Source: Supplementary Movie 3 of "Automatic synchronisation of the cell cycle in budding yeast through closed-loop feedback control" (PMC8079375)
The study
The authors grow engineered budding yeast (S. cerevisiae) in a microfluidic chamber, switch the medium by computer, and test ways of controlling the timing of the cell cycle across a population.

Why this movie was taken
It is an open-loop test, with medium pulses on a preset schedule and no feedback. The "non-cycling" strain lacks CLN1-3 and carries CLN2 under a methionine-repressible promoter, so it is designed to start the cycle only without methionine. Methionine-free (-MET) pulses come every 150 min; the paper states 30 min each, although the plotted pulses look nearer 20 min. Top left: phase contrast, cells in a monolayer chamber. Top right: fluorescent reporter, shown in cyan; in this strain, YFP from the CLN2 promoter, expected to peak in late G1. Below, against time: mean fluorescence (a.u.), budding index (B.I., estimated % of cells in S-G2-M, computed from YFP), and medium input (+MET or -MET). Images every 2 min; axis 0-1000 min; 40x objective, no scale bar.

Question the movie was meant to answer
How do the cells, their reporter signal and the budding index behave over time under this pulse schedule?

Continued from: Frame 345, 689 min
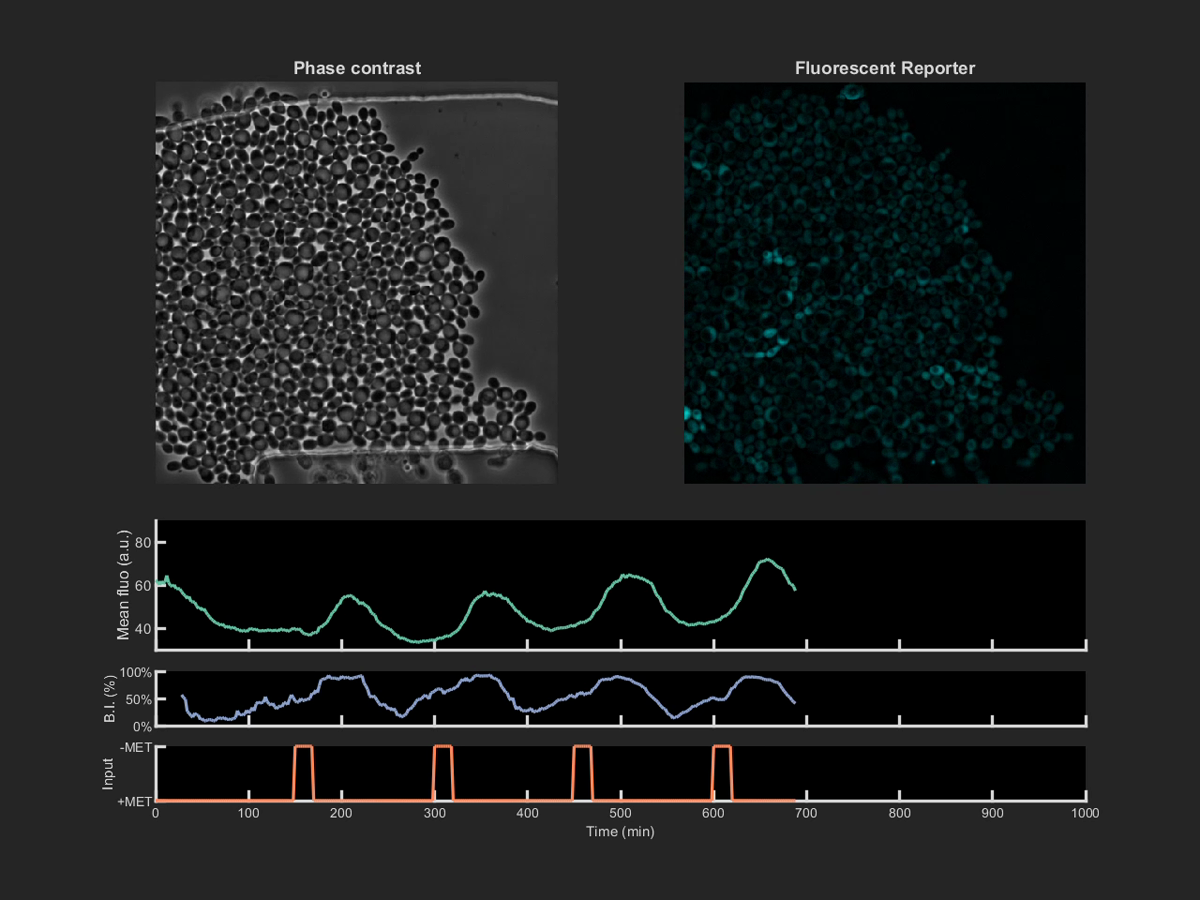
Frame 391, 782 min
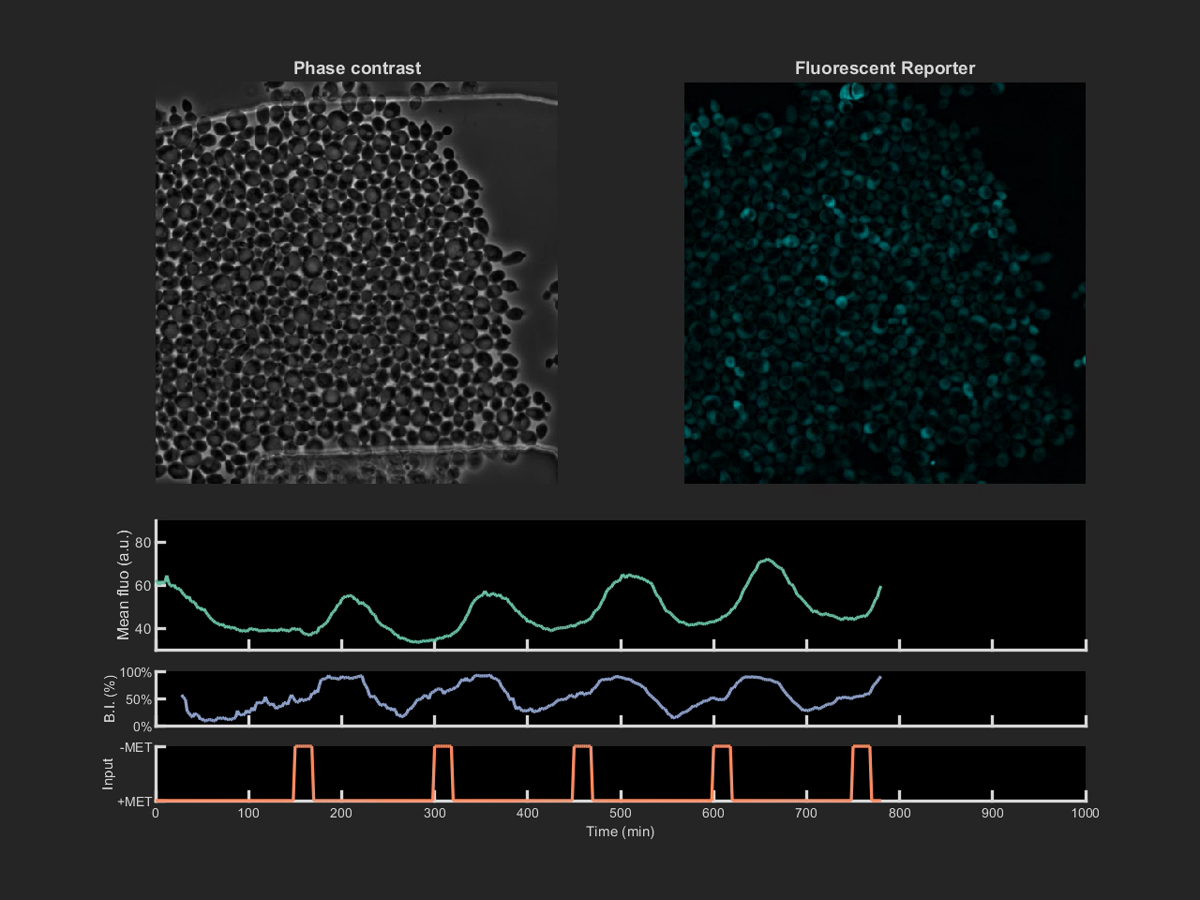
The population has finished winding down the fourth-pulse programme and is now passing Start on the fifth pulse (about 750 to 770 min). Mean YFP falls from 58 to a shallow trough near 45, while buds at the free edge enlarge and the sheet fills its indentations. The bright interior group fades by about 719 min and the lower-edge group later, which favours late entrants running the same programme behind the majority.

By 735-752 min, different scattered cells outshine their neighbours, too early for the pulse, so leaky entry persists. The troughs have risen from about 34 to 45 since the second pulse, perhaps through such escape, though crowding could contribute.

After 766 min, YFP brightens across the sheet and its mean climbs steeply to 59. By 778-782 min, several edge cells carry tiny pointed buds, about 30 min after methionine removal, the same delay at which the first buds followed the first two pulses. Packing has therefore not slowed the edge cells' response.

The budding index falls to about 28% near 700 min, recovers to 55% before the pulse, then reaches 90%, still ahead of visible budding.

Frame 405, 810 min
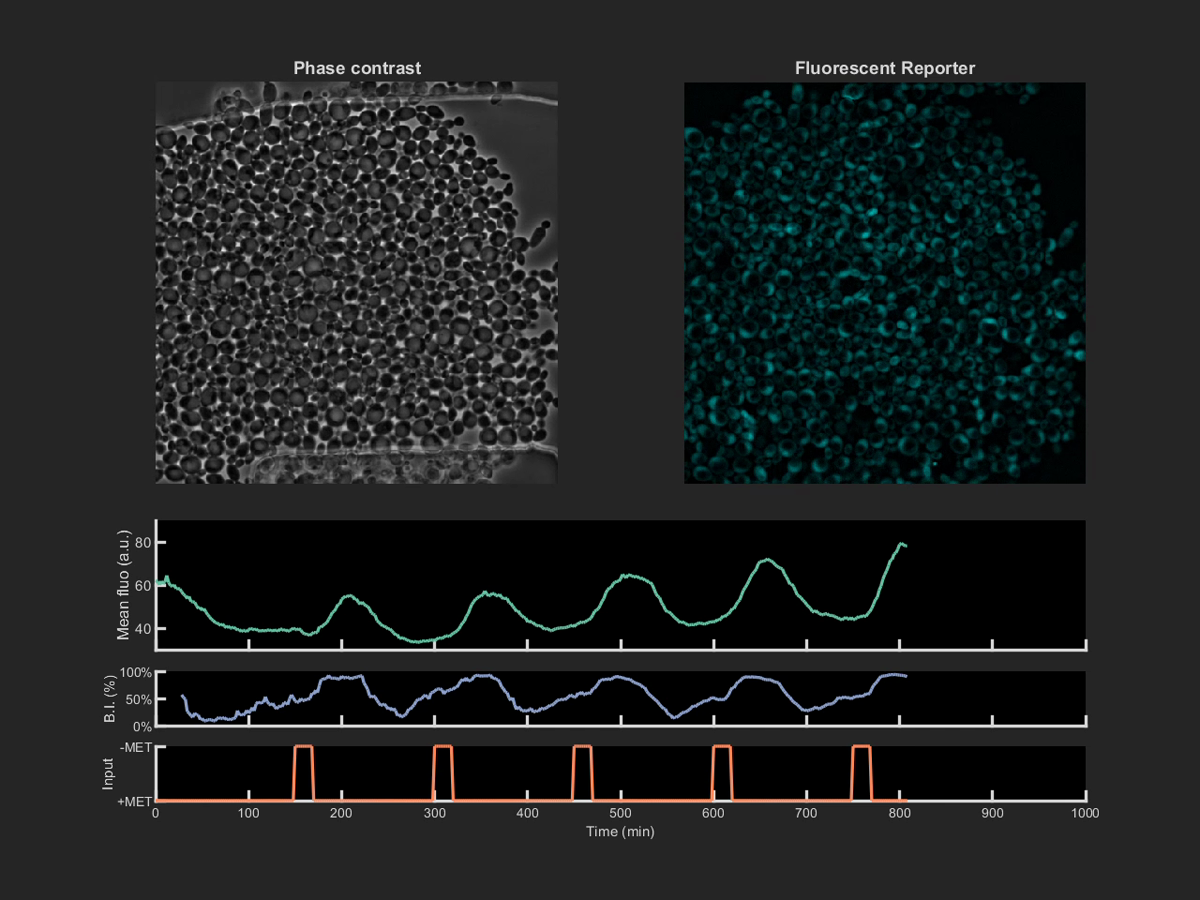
The population has passed Start on the fifth pulse, and its late-G1 expression has just crested. Mean YFP climbs from about 59 to 79 by roughly 804 min and then eases to 78, although methionine has been back since about 770 min. The crest comes about 54 min after methionine removal, close to the earlier delays, so each pulse appears to set the clock reproducibly.

Nearly every cell now carries strong YFP, and the interior cells that stood out at 782 min blend into their neighbours, as expected when the majority catches up with early escapees. Larger cells show YFP crescents, probably cytoplasm pressed aside by big vacuoles. Small buds are clearer along the advancing free edge, while the packed interior remains hard to score.

This is the highest peak. The trough before it was only 2-3 units above the previous one, so a raised baseline explains about a third of the 7 extra units; the swing itself has grown from about 30 to 35. The middle of the rise (20-80%) takes about 19 min, quicker than the 26 min of the fourth pulse but the same as the first two, so entry may be tighter than last time without being tighter than at the start. Larger, brighter cells or light from crowded neighbours could also widen the swing. The budding index plateaus near 95%.

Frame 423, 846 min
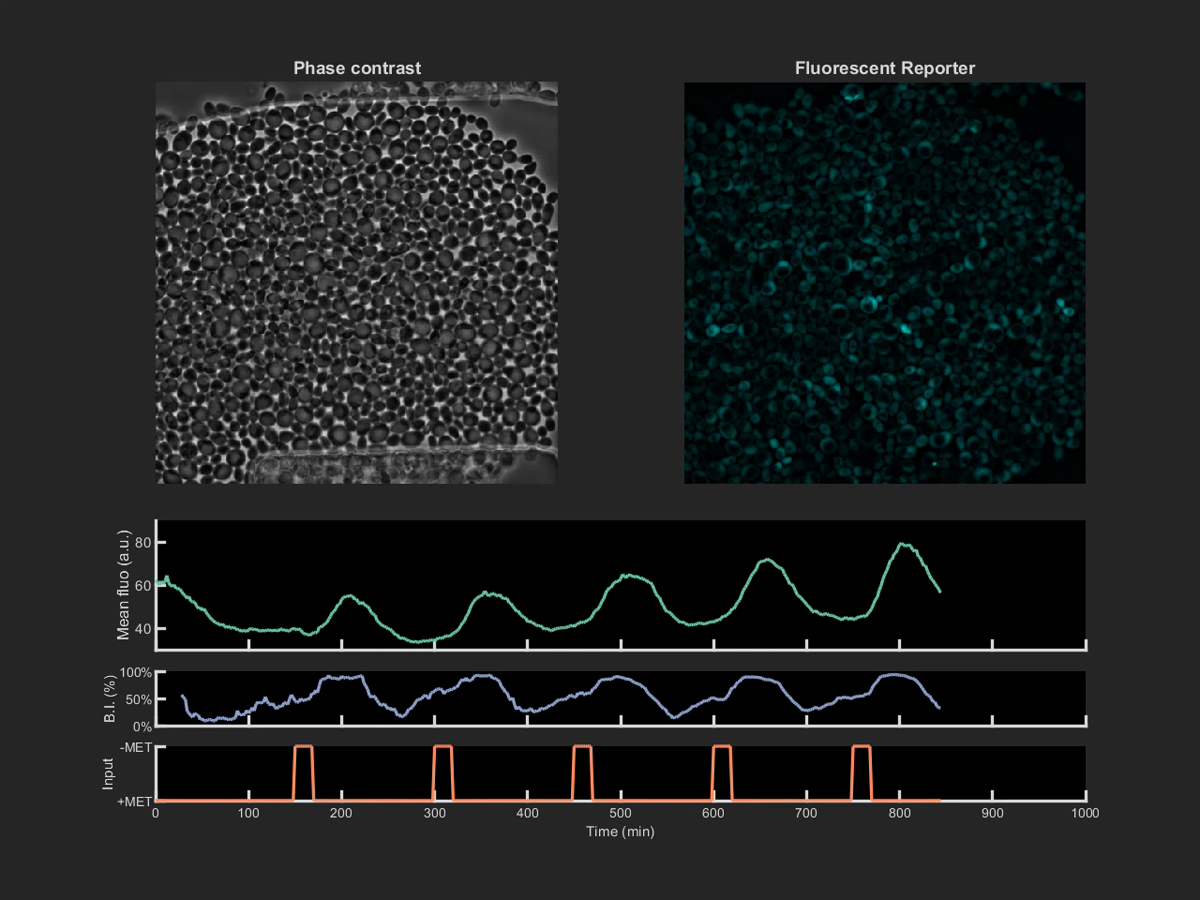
The population is leaving the late-G1 programme that the fifth pulse switched on, while growth continues in methionine. YFP dims across the sheet and its mean falls from about 78 to 57, slowly at first and then steeply after about 820 min. At that steep rate the signal would halve in roughly an hour, faster than dilution would allow in cells that double about once per 150 min pulse cycle. YFP turnover therefore probably adds to SBF shutoff and dilution, though bleaching or cells leaving view could contribute.

A few cells go the other way. From about 828 min, individual cells in the interior and near both side margins stay bright or brighten while neighbours fade, so they are probably late entrants or escapees.

Growing cells fill the indentations along the free edge, leaving only an upper corner open. The budding index drops from about 92% to 33%, but crowding hides whether buds have divided, so it again mainly tracks YFP.

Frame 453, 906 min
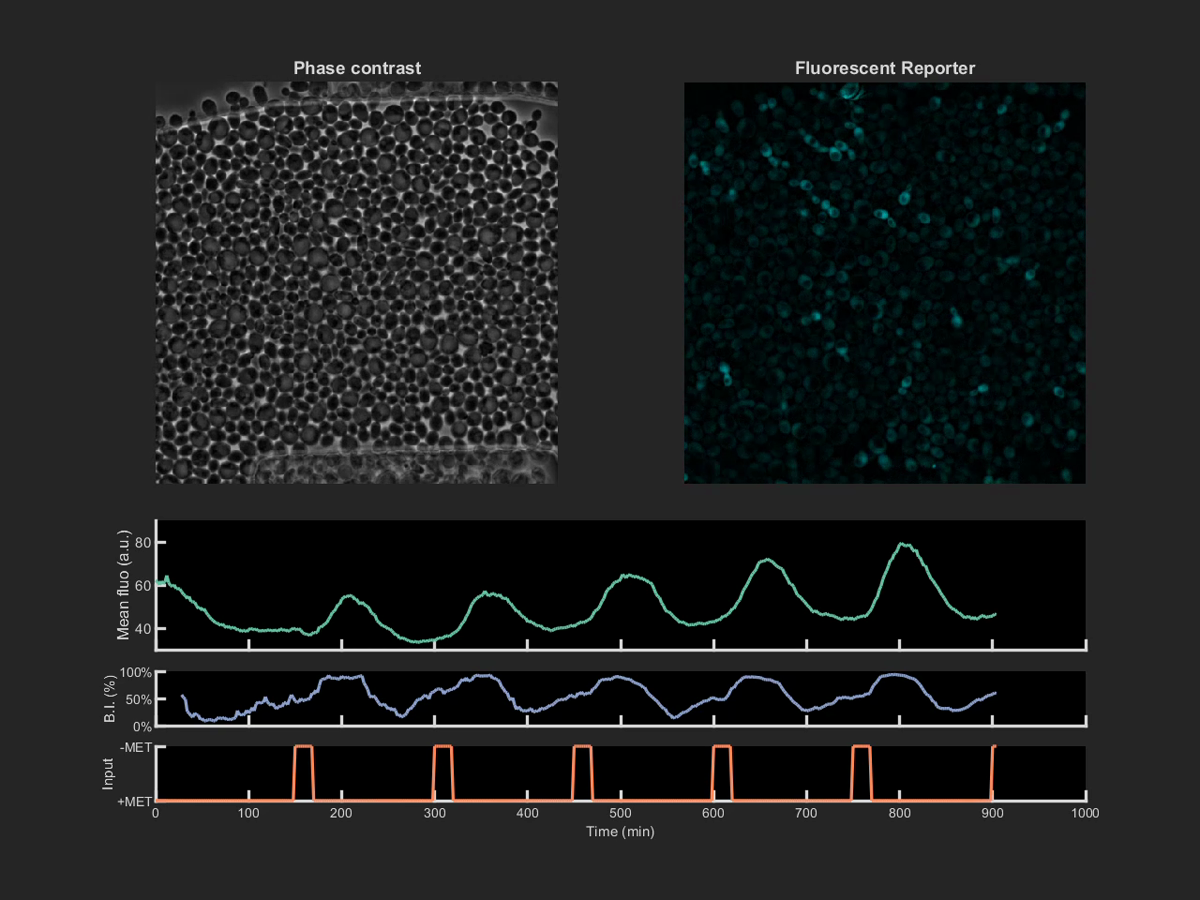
The population has finished the fifth-pulse programme and is meeting the sixth pulse, which began at about 900 min, too recently for any response. Mean YFP falls from about 57 to 45 by 880 min and flattens as most cells go dark, fitting continued loss of old reporter without new late-G1 transcription. This trough matches the previous one, so the rising baseline has levelled off, at least for now.

The small upturn to 47 comes from escapees. From about 866-876 min, a string of neighbouring cells near the upper wall brightens, and an isolated cell toward the lower left lights up with a small attached body, probably its bud. Neighbours escaping together may be relatives at a similar size and phase, or may share locally depleted methionine. Two interior cells bright since 846 min fade, one by about 896 min and a large one with small attached cells by about 906 min, favouring late entrants.

Growth nearly closes the open corner. The budding index dips below 30%, then reaches 60% before the pulse can act, again outpacing visible escape.

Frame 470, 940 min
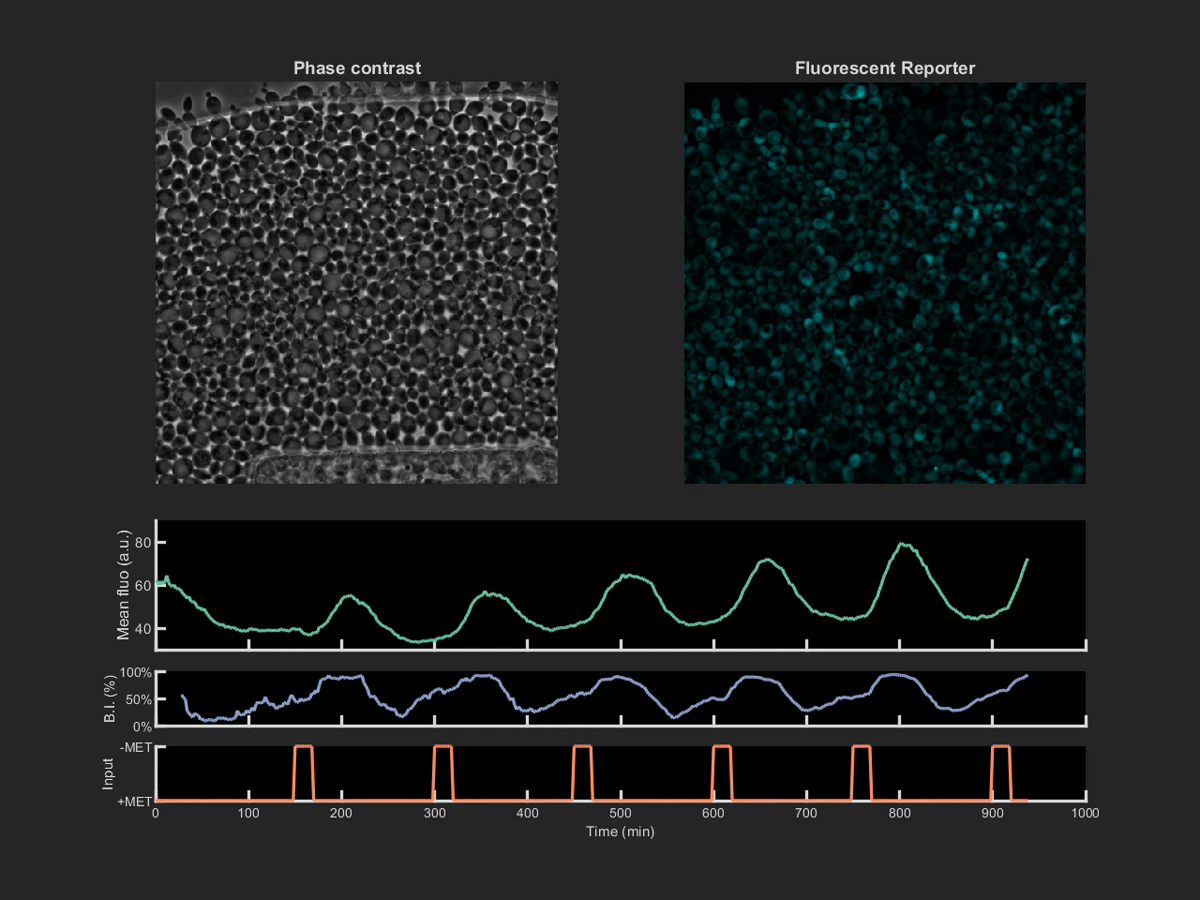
The sixth methionine-free pulse (about 900 to 920 min) is now carrying most of the population through Start. Mean YFP creeps from about 46 to 50 during the pulse, probably still through escapees, then climbs steeply to about 72 by 938 min, after methionine has returned. The steepening comes about 20 min after methionine removal, much as with the fifth pulse. Cells therefore still seem to need a similar time to make Cln2, switch on late-G1 transcription and mature YFP, even in a packed chamber. Methionine-free medium evidently still reaches the interior, because YFP brightens across the whole sheet rather than just at its edge.

The escapees near the upper wall lose their prominence from about 922 min as their neighbours brighten. Small profiles appear between larger cells by 934-940 min and may be new buds, though crowding prevents a firm count. Growth has almost filled the upper corner. The budding index reaches about 93%, again ahead of the buds that can be confirmed, and YFP has not yet peaked.

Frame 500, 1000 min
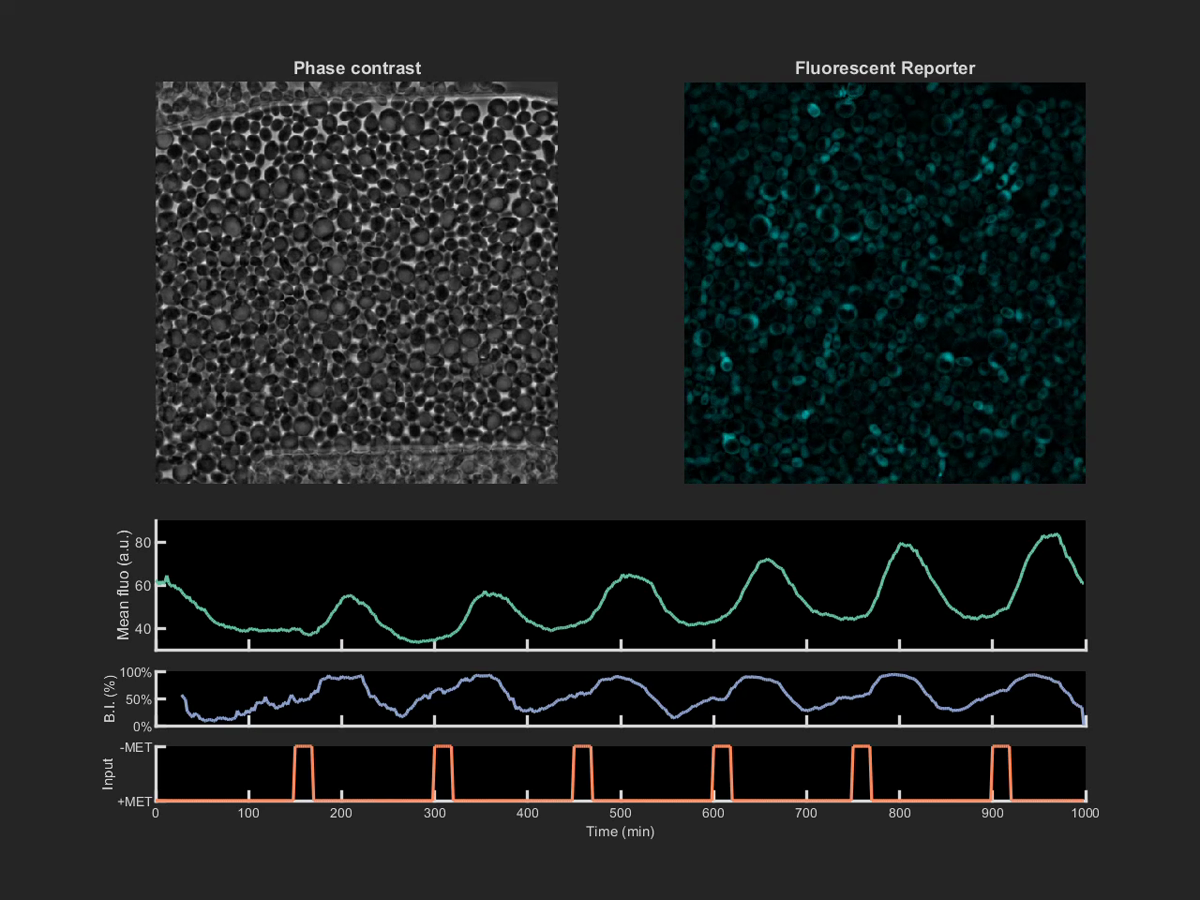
The sixth pulse has carried the population through another round of late-G1 expression, which is now shutting down. Mean YFP rises from about 72 to 84, the highest yet, and crests near 968 min, about 68 min after methionine removal rather than the earlier 53-60. The start of the response is not late: the signal is half-way up at about 30 min, as after the previous four pulses. Medium exchange in the filled chamber is therefore probably not much slower, and the late crest more likely reflects laggard cells extending the top of the wave. The mean then falls to about 61, somewhat faster than in the previous cycle.

Cells in the upper-right interior and lower left stand out increasingly from their neighbours as the mean falls, so they are probably late entrants. Large cells show YFP crescents around probable vacuoles, and cells press over the upper wall, so growth continues, but crowding hides division.

The budding index falls from about 95% to 35%; its final plunge to zero is probably an end-of-record artefact. Across six pulses the YFP rhythm follows the schedule. The middle of each rise takes 19-26 min with no trend, and with persistent escapees and shallow budding-index troughs this indicates imperfect synchrony without progressive tightening.

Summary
These yeast lack CLN1-3, so they depend on methionine-repressible CLN2 to activate Cdc28 and pass Start. The CLN2-promoter YFP reports the late-G1 transcription that accompanies this step.

In methionine, most cells finish the cycles under way and probably collect in G1 while still growing. Mean YFP falls from about 60 to 39 by roughly 90 min, although some cells escape the block before the first pulse. Each of the six methionine-free pulses (150, 300, 450, 600, 750 and 900 min) is followed by a broad YFP rise. The first small buds emerge about 26-35 min after methionine removal wherever cells are clear enough to score (the first three pulses, and the free edge on the fifth). The first five YFP waves crest 53-60 min after removal, and the sixth after about 68 min. Small buds become widespread after the first three pulses and keep growing once methionine returns, so commitment outlasts the inducing signal. YFP then fades, probably through SBF shutoff, growth dilution and protein turnover. Between 303 and 1000 min, scattered clusters grow into a packed sheet, showing that biosynthesis and proliferation continue.

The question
The movie answers this partly. It clearly shows reporter and budding-index waves following the 150 min schedule: the complete traces at 1000 min show one YFP peak per pulse, with peaks rising from about 55 to 84. The budding index reaches 90-95% in each wave but usually bottoms at only 15-30%, and often recovers towards 50-65% before the next pulse. In the same authors' movie of this strain held without methionine, the index instead stays near 60-65% without waves, so the rhythm comes from the pulses. Escapees at 303 and 782 min, and a pair that ignores the second pulse (423 min), show imperfect synchrony. The middle of each YFP rise takes 19-26 min with no trend, so there is no clear progressive tightening.

The movie cannot establish how many cells divide in step. The index is computed from YFP and often departs from visible buds, too high before pulses and too low while buds are still growing, and crowding hides budding and division late on. Without feedback in this run, it cannot rank control methods.

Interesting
1. Some cells brighten and bud in methionine before a pulse (94, 114, 303 min). Earlier work with a cln1-3 MET3-CLN2 strain reported that all cells arrest in methionine (PMC2194624), so this escape is unexpected. Leaky CLN2 reaching threshold in larger cells could explain it. I am confident that escape occurs, but not of its cause. Tracking size and lineage alongside tagged Cln2, at several methionine doses, would test it.

2. Many cells become very large and round, with YFP crescents (523, 1000 min). Growth probably outpaces division: earlier work found that pulses spaced beyond the natural doubling time made cells larger at each division (PMC2194624), and the pair that missed the second pulse here kept enlarging. The enlargement is clear; the reading of crescents as cytoplasm around swollen vacuoles is probable. A vacuolar dye, a nuclear marker and lineage tracking would test both, and changing pulse spacing should shift cell size.

3. YFP peaks climb, and troughs rise from about 34 to 45 after the second pulse. In the authors' movie of the same strain held without methionine, mean YFP also climbs, from about 30 to 60, as the chamber fills. The rise therefore needs neither pulses nor escape, which favours crowding, out-of-focus light or reporter build-up. I have low confidence in which. Segmented single-cell YFP, a constitutive second fluorophore and a chamber kept sparse would separate them.

